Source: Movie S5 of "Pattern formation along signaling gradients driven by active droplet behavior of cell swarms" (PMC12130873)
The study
The authors use light sheet imaging and mathematical modelling to study how populations of Dictyostelium, spotted on lawns of the bacteria they eat, move, organise and start development in relation to the bacterial gradient.

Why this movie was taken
It is a computed quantification of the light sheet recording in Movie S3, not raw fluorescence. The recording shows a feeding front (the edge where cells meet the bacterial lawn) of AX2 Dictyostelium with H2B-mCherry nuclei on GFP-labelled Klebsiella. Both panels are tilted 3D surface maps of the same area. Top: height of the Dictyostelium population. Bottom: quantity of bacteria, estimated by a sum z-projection. No colour key is given; in the frames, darker purple appears to mean taller (top) or more bacteria (bottom), and yellow fewer bacteria. Axis ticks are in µm (about 3000 by 1300; height ticks to 100). The printed clock runs from 2 to 420 min, about 2 min per frame.

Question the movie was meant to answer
How do the shape and height of the cell population at the feeding front change over time, and how does the distribution of bacteria change alongside?

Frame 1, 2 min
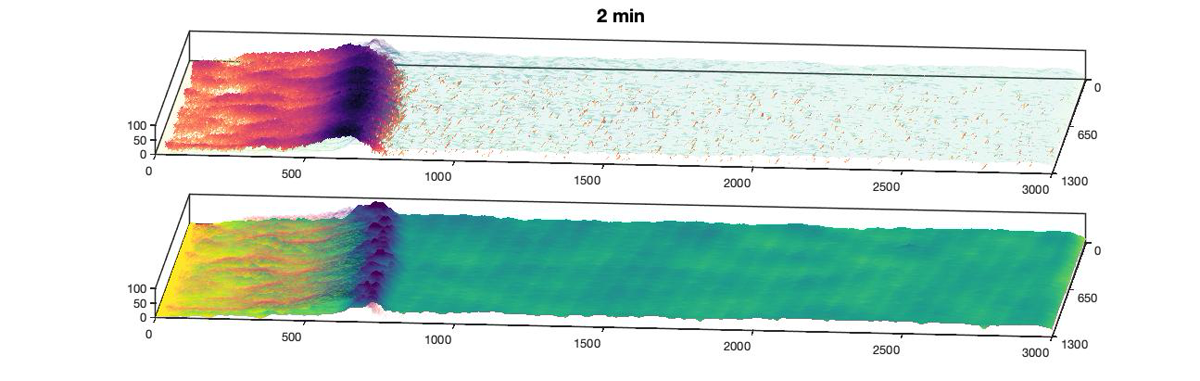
Dictyostelium amoebae hunt bacteria by crawling toward chemicals such as folate, engulfing the bacteria and digesting them in phagosomes. From other work, cells that exhaust their food stop proliferating and start the cAMP-based signalling that leads to aggregation. A feeding front joins these states: lawn ahead, feeding cells at the edge, hungrier cells behind. By eating bacteria, and probably by breaking down attractant, the cells can sharpen the gradient they follow. The movie asks whether the population holds its shape as it consumes the lawn.

At 2 min the front is already established. The amoebae are heaped into a multicellular ridge across the whole edge, roughly 600–750 µm along the field, with a steep, ragged leading side. Behind it the population thins into streaks running along the axis of travel, where bacteria are largely depleted. Ahead, the Klebsiella lawn is nearly even; the scattered specks in the height map could be isolated cells or segmentation noise.

Bacterial signal peaks in a lumpy band on the leading side of the cell ridge, above the level of the untouched lawn. Cells may be sweeping up or piling bacteria there, but the summed projection would also count GFP in freshly ingested bacteria stacked within the heap.

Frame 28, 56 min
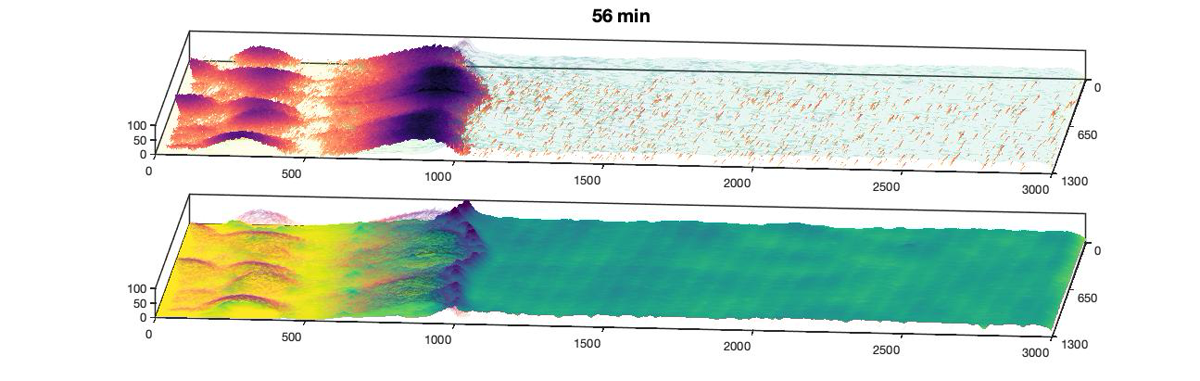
The feeding population travels as a coherent swarm while its rear splits away. The leading edge advances fairly steadily, by about 270 µm in 54 min (roughly 5 µm/min), a pace that crawling amoebae can probably match, so how fast the cells consume bacteria and renew the gradient may be what sets it. The bacterial peak moves with the edge and does not build up steadily, so ingestion and digestion probably keep up with the lawn being entered. Bacteria fall away beneath the swarm's long tail.

Behind, the streaks gather by 20 min into rounded mounds centred about 300 µm along the field, and the zone between them and the swarm becomes nearly empty of cells and bacteria. Some bacterial signal remains around the mounds while they form, so clumping need not await complete starvation. Cell cohesion is the likelier cause: in a companion recording from this study, cells lacking the cAMP-making cyclase ACA shed similar clumps, although in other work starved ACA-null cells fail to aggregate (PMC3316131).

The swarm itself stops being uniform: a furrow along the direction of travel divides its crest into two main humps, and its edge bulges unevenly. Cohesion drawing cells into separate heaps is one possible cause.

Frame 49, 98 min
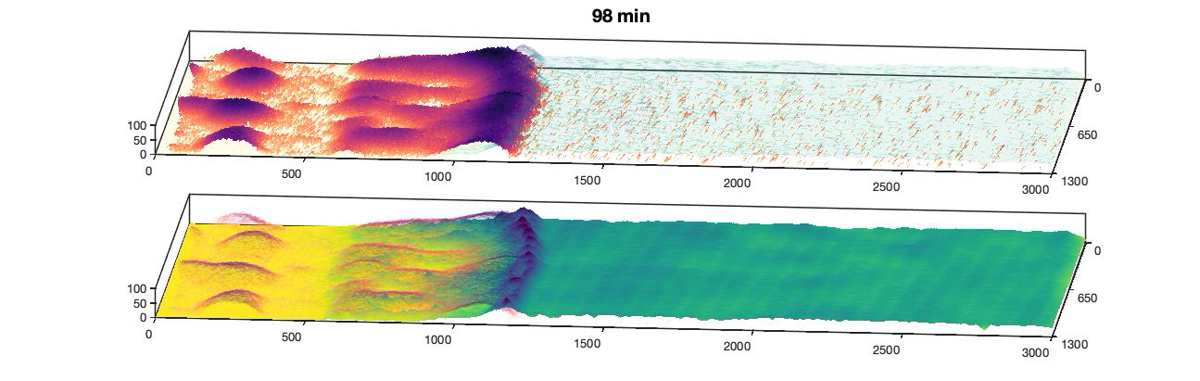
The swarm stretches as its feeding edge outruns its rear. The edge advances about another 200 µm in 42 min, again near 5 µm/min, while the back boundary barely moves, so cells are being left behind. The crest sinks by roughly 5–10 µm as the tail lengthens, and amoebae on bacteria typically take hours to double, so redistribution probably explains this better than growth. Cells at the edge still meet food and a gradient, whereas those behind probably have too little of either to keep pace.

The lagging cells condense into ridges along the direction of travel, and by 98 min the clefts between them are nearly bare. Bacteria decline along this tail, consistent with cells clumping, probably by cohesion, as food runs out. The older mounds shift roughly 50 µm further from the front as they fuse with smaller heaps behind them, growing taller and more distinct while the cell layer around them thins.

At the edge, the two humps reorganise into a more continuous crest, so the earlier furrow did not split the front. The bacterial peak still travels with it, now more even across the edge, suggesting that supply and consumption remain roughly balanced.

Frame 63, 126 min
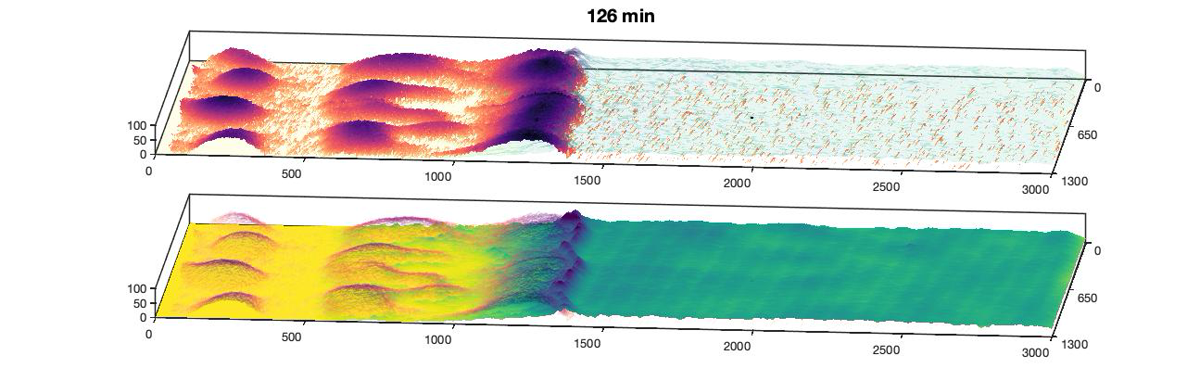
The swarm is shedding a second batch of cells. Its edge advances about another 140 µm in 28 min, still near 5 µm/min, while the stretched tail thins in the middle. By 126 min, open gaps and thin strands separate a compact front from lagging cells rounding into mounds centred near 680 µm, so the break is not yet complete.

Cells at the neck probably join whichever heap is closer: those forward still sense food, while those behind are probably held by cohesion, since ACA-null cells in the companion recording also shed clumps. Bacterial signal falls most around the thinning neck, consistent with local food depletion, although clearance of ingested GFP would contribute.

The new mounds lie roughly 470 µm ahead of the older set, which is still settling slightly rearward, hinting that the swarm repeatedly elongates and then pinches off its rear. At the edge, cells again heap into distinct humps, so the smoother crest was temporary. The bacterial band keeps pace with the edge but becomes more scalloped.

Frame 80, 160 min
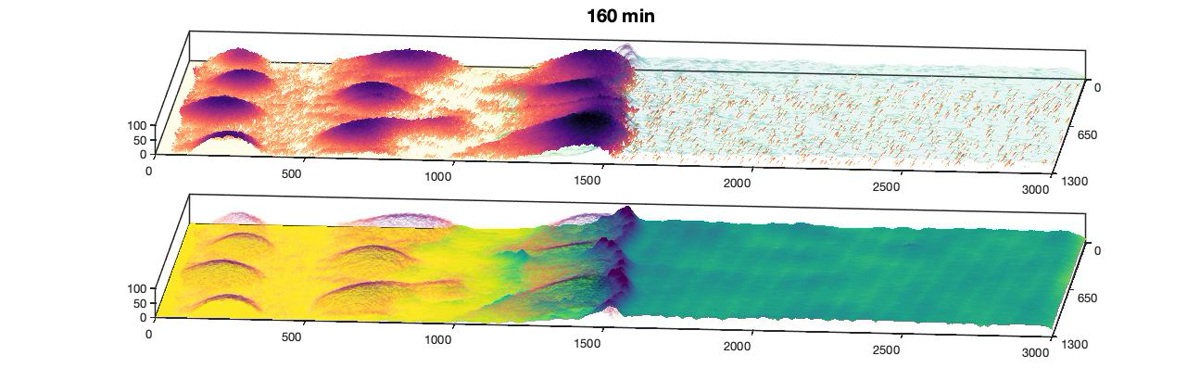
The swarm has now essentially shed its second batch of cells. The thin strands linking it to the laggards have largely withdrawn, leaving only a sparse scatter of cells between them, while the edge advances about another 170 µm in 34 min, still near 5 µm/min. This supports repeated elongation and pinching off.

The stranded cells coalesce: parallel streaks merge into larger mounds, and a small satellite heap joins its neighbour as an elongated ridge. Cohesion probably drives this, and the mounds do not chase the front, suggesting they no longer follow the food gradient.

The front is already partitioning again, with a narrow ridge emerging between its two main humps and each tapering rearward. Bacteria are nearly gone around the new mounds, but a patch persists behind the front where the cell cover is thin, probably because fewer cells graze there. The bacterial band breaks into sharper peaks, suggesting that feeding or accumulation has become uneven along the edge.

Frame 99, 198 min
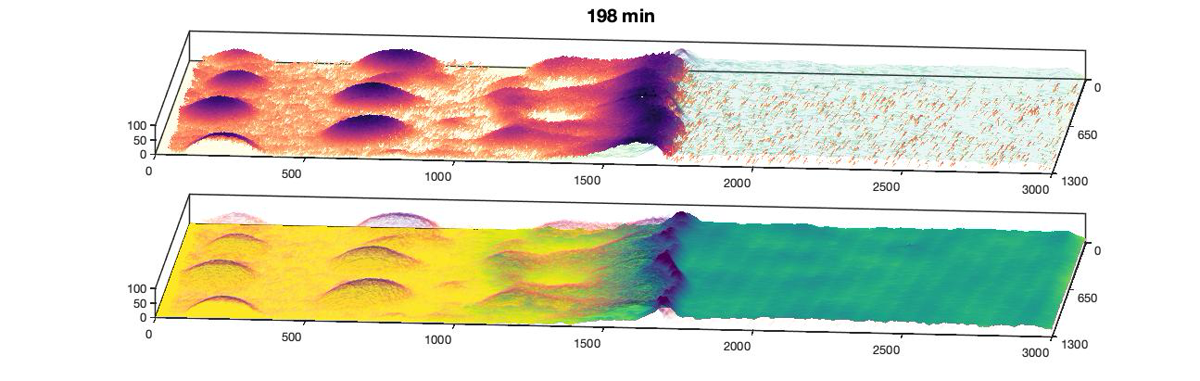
The swarm is entering a third cycle of stretching. Its feeding edge advances about another 180 µm in 38 min, still near 5 µm/min, while its rear stays close to 1100 µm and the tail draws out and flattens. Bare clefts open between the tail's streaks, and cells begin to thicken at its far end, roughly 450–500 µm ahead of the second mounds. That spacing strengthens the case for repeated shedding, although this tail is still attached.

At the front, the two humps and the narrow ridge between them fuse into a continuous crest, so the partitioning seen at 160 min was temporary. Cohesion and lateral movement of cells could both smooth it.

The leftover bacterial patch disappears as cells thicken around it, consistent with delayed grazing, and signal falls along the tail. The bacterial band becomes fewer, broader peaks. The second mounds round up to about 70 µm and draw in their trailing cells without following the front, probably through cohesion.

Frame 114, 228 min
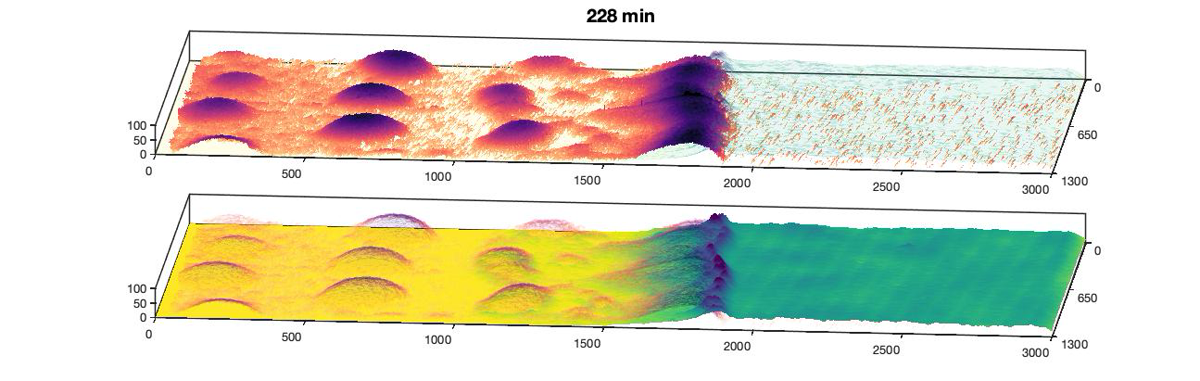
The swarm is depositing a third batch of cells. The feeding edge advances about another 150 µm in 30 min, again near 5 µm/min, while laggards around 1050–1250 µm round up into separate mounds. The cells between thin to streaks and small clumps, so detachment is nearly but not fully complete.

Batches began separating at roughly 100-min intervals. At this speed that gives about 500 µm, close to the observed mound spacing, so a steady front with periodic shedding could set the pattern.

Bacterial signal is still present in the new mounds as they condense, then falls by 228 min. Clumping therefore need not await complete clearance, although undigested GFP inside cells could account for this signal. That favours cohesion over full starvation-induced cAMP aggregation, which usually takes hours to develop.

The remaining front cells gather into a thicker, largely continuous crest, and the bacterial band splits into smaller peaks. The second mounds reach their greatest height, about 75 µm. The first mounds, having stopped shifting, begin to sink by up to 10 µm as their cells probably start to loosen or spread.

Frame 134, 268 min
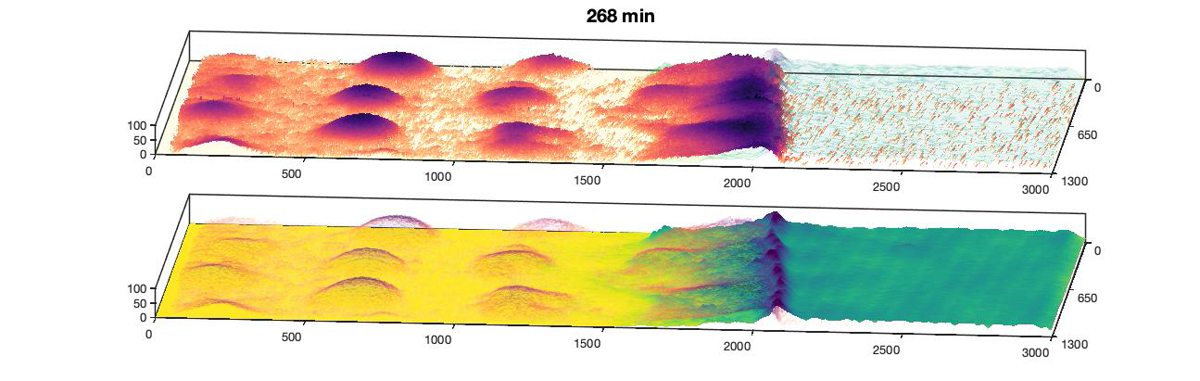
The swarm has finished shedding its third batch and is already stretching again. Its edge advances about another 200 µm in 40 min, still near 5 µm/min, while the streaks and small clumps behind it thin out or join nearby heaps. Between the batches only sparse cells remain on nearly cleared ground. The third mounds stay near 1050–1250 µm, some elongating along the direction of travel, probably as they take in stragglers.

The thick crest spreads rearward and, from about 250 min, divides into two main humps with tapering tails. Cells are probably being redistributed from the heap into those tails, the likely precursors of a fourth batch. Bacterial signal fades along the tail but persists where cell cover is thin, while the bacterial band becomes straighter and narrower, so feeding at the edge may be more even.

The oldest mounds keep flattening, from about 60 to 50 µm, while a thin cell layer covers the ground around them, so these clumps can loosen. Fading cohesion or a shift in chemical attraction could be responsible; neither is visible here.

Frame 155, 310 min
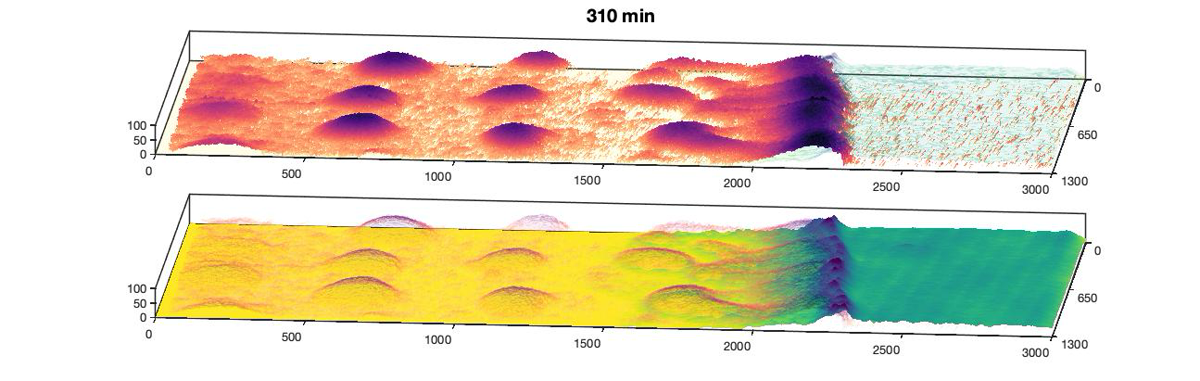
The swarm is now depositing a fourth batch of cells, and these laggards heap up before they detach. The feeding edge advances about another 200 µm in 42 min, still near 5 µm/min, while tail cells round into mounds near 1600–1850 µm, distinct by 290 min. Bare clefts open around them, but streaks still join them to the front at 310 min. Clumping within the tail may therefore drive the separation by drawing cells out of the connecting streaks.

These mounds lie roughly 450–500 µm ahead of the third set, so the spacing persists. Bacterial signal also lingers around them, again suggesting that cells need not clear all food before clumping, and modestly favouring cohesion over full starvation-induced aggregation.

The front's two humps merge into a more continuous crest, as in earlier cycles. The third mounds draw in their tails and become compact, while the oldest keep flattening into the surrounding cells, so mound cohesion is probably reversible.

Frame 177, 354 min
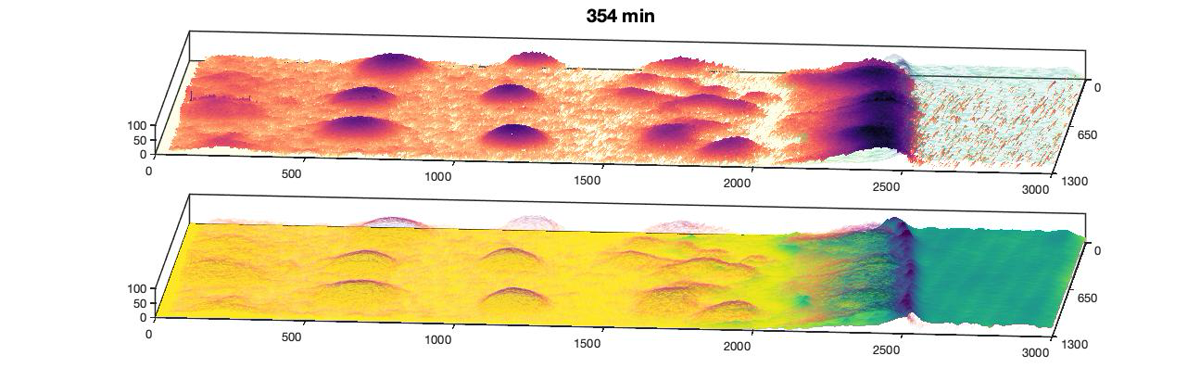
The swarm has essentially shed its fourth batch of cells, and the laggards break into more, smaller heaps than before. The linking streaks thin first, then retract by about 340 min, leaving a nearly bare gap near 2000–2100 µm. The long mound nearest the field's near side splits, its leading part rounding up roughly 200 µm ahead of its main heap. Cells caught in the connecting streak probably cohere locally rather than joining either larger neighbour, so the spacing within a batch is less regular than that between batches.

The front holds a compact, tall crest until about 332 min, then stretches rearward and partitions into several humps, starting another cycle. Its edge advances about 220 µm in 44 min, still near 5 µm/min. Small bacterial patches persist at its thin rear margin, probably escaping grazing where cells are sparse.

The second mounds now begin to flatten, as the oldest did earlier, while the third stay compact, suggesting that mounds loosen with age.

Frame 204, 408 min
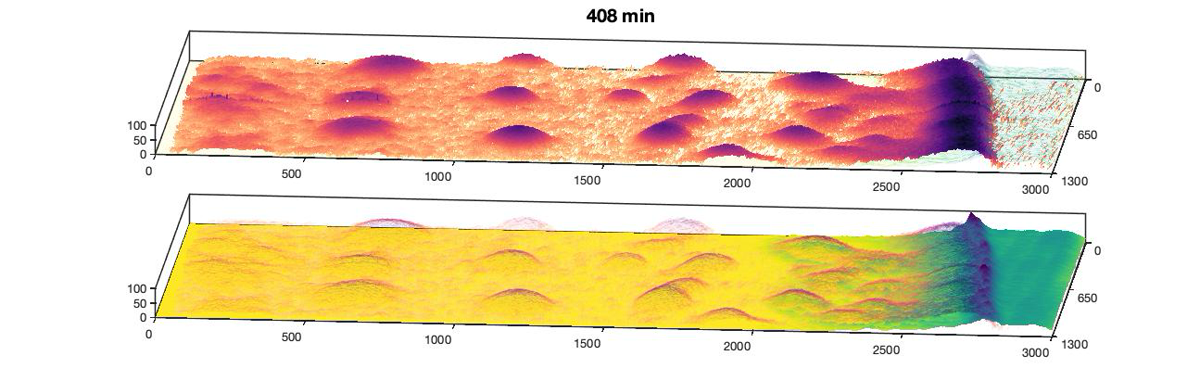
The swarm completes another stretching cycle and begins depositing a fifth batch of cells. Its feeding edge advances about another 260 µm in 54 min, still near 5 µm/min, while its rear stays near 2050 µm. Tail streaks first lengthen, then gather by about 398 min into mounds near 2050–2200 µm, roughly 430 µm ahead of the fourth set. Smaller heaps and streaks still link them to the front, so shedding is incomplete.

The forward cells fuse their humps into a tall, continuous crest. Bacterial signal falls along the tail and the leftover patches vanish, but some signal remains around the condensing heaps, again showing that clumping precedes full clearance.

The fourth batch sorts itself out: most of its streaks round up, the small leading mound keeps its height while drifting toward the field's near margin, and a neighbour lengthens across the direction of travel, perhaps exchanging cells locally. All the second mounds sink together, from about 60 to 50 µm, and the third begin to sag. Each older batch starts to sink roughly 170–210 min after it separates, which strengthens the idea that mound cohesion fades with age.

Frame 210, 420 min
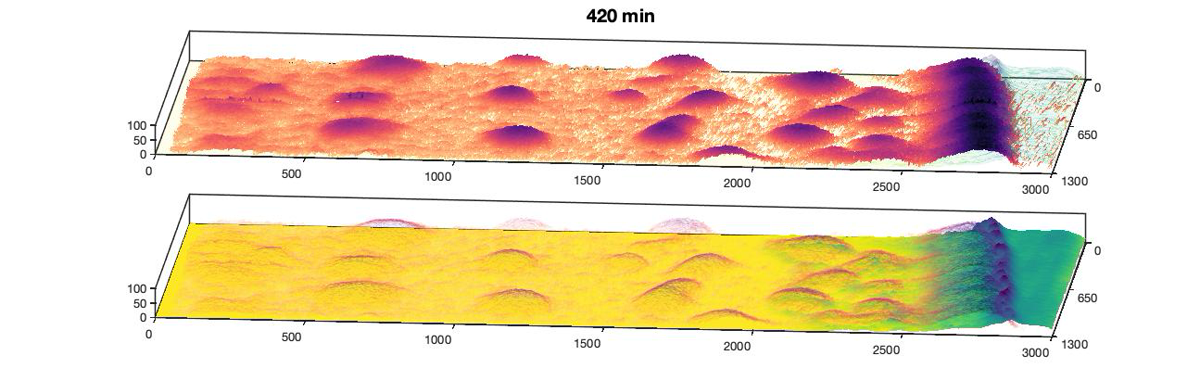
The swarm has nearly released its fifth batch of cells, while its feeding edge advances about another 60 µm in 12 min, still near 5 µm/min. Streaks that bridged the laggards and the front round up into a second, staggered row of heaps roughly 200–250 µm ahead of the first, and bare patches widen between them. As in the fourth batch, bridge cells probably cohere locally instead of joining a larger neighbour. Thin cover still reaches the front, so detachment is incomplete.

The front stays a tall, continuous crest. Bacterial signal fades among the heaps, and the sharp peak at the edge's far side subsides as the band becomes a row of smaller peaks, so local accumulation or feeding keeps shifting. The second mounds remain low and broad, near 50 µm, and the first are barely above the surrounding cells, further evidence that mounds loosen.

Across the movie, the population keeps a steady front by shedding its rear about every 100 min. Balanced feeding at the edge and clumping behind could explain this. The maps show no signal or force, but the companion ACA-null cells also shed clumps, so cohesion is a likelier cause of the clumping than ACA-driven cAMP relay.

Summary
Dictyostelium amoebae keep a feeding swarm moving by eating into the lawn while leaving cells behind. In other work, they follow and break down folate, and cells left behind the attractant gradient lose direction (PMC4794234). Here the heaped swarm advances about 2.1 mm between 2 and 420 min, near 5 µm/min throughout, and nearly clears the Klebsiella behind it.

The swarm repeatedly stretches as its edge outruns its rear, then the lagging cells round into mounds and the links thin. The first mounds gather by 20 min, and later batches separate near 126–160, 228–268, 310–354 and 398–420 min, the last still incompletely. Successive batches sit about 470–550 µm apart, matching steady travel with shedding roughly every 100 min. Between sheddings, the crest divides into humps and fuses again.

The first mounds shift about 100 µm rearward while fusing with heaps behind; later ones largely stay in place. The oldest begin to flatten near 200 min and the second near 310 min. Cohesion probably forms mounds: the maps show no signal, but cells lacking the cAMP-making cyclase ACA shed similar clumps in a companion recording.

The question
The movie answers this clearly for shape and partly for bacteria. The population keeps a steep front about 70–80 µm tall, but its height redistributes cyclically: the crest stretches into a tail, the tail condenses into mounds, and the crest gathers again. The frames at 126, 228, 310 and 420 min show successive batches; 2 min shows the starting ridge.

The lawn ahead stays nearly even, a bacterial peak travels with the edge, and signal falls along the tail and is nearly gone around older mounds. The summed projection cannot separate free from ingested bacteria, and cell relief seems overlaid on the bacterial map. The maps also cannot establish which signals or forces cause shedding.

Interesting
First, the crest stays tall despite losing five batches. Cell volume estimated from the height map rises by roughly two-thirds while the leading 400 µm stays nearly constant, so growth may replace shed cells. Moderate confidence, since cells could cross the field's margins and packing is unknown; track nuclei and divisions, and compare cell number with bacteria consumed.

Second, mounds loosen with age: the first two batches and one third-batch mound start to sink about 170–210 min after separating, and every second-batch mound falls from about 75 to 50 µm by 420 min. The flattening is clear, its cause uncertain; similar clumps persist for about ten hours in a companion macroscopic recording, so imaging conditions might contribute. Track cells leaving mounds, with a cAMP reporter and adhesion mutants.

Third, a bacterial band above lawn level rides the edge without steadily growing. A companion side view of another swarm shows a dense, continuous wedge of bacteria at the swarm's leading foot, mostly ahead of the nuclei, which favours free bacteria piling up over stacked ingested GFP. What piles them is unknown; image optical sections with a membrane marker and pH-sensitive bacteria, and compare phagocytosis mutants.

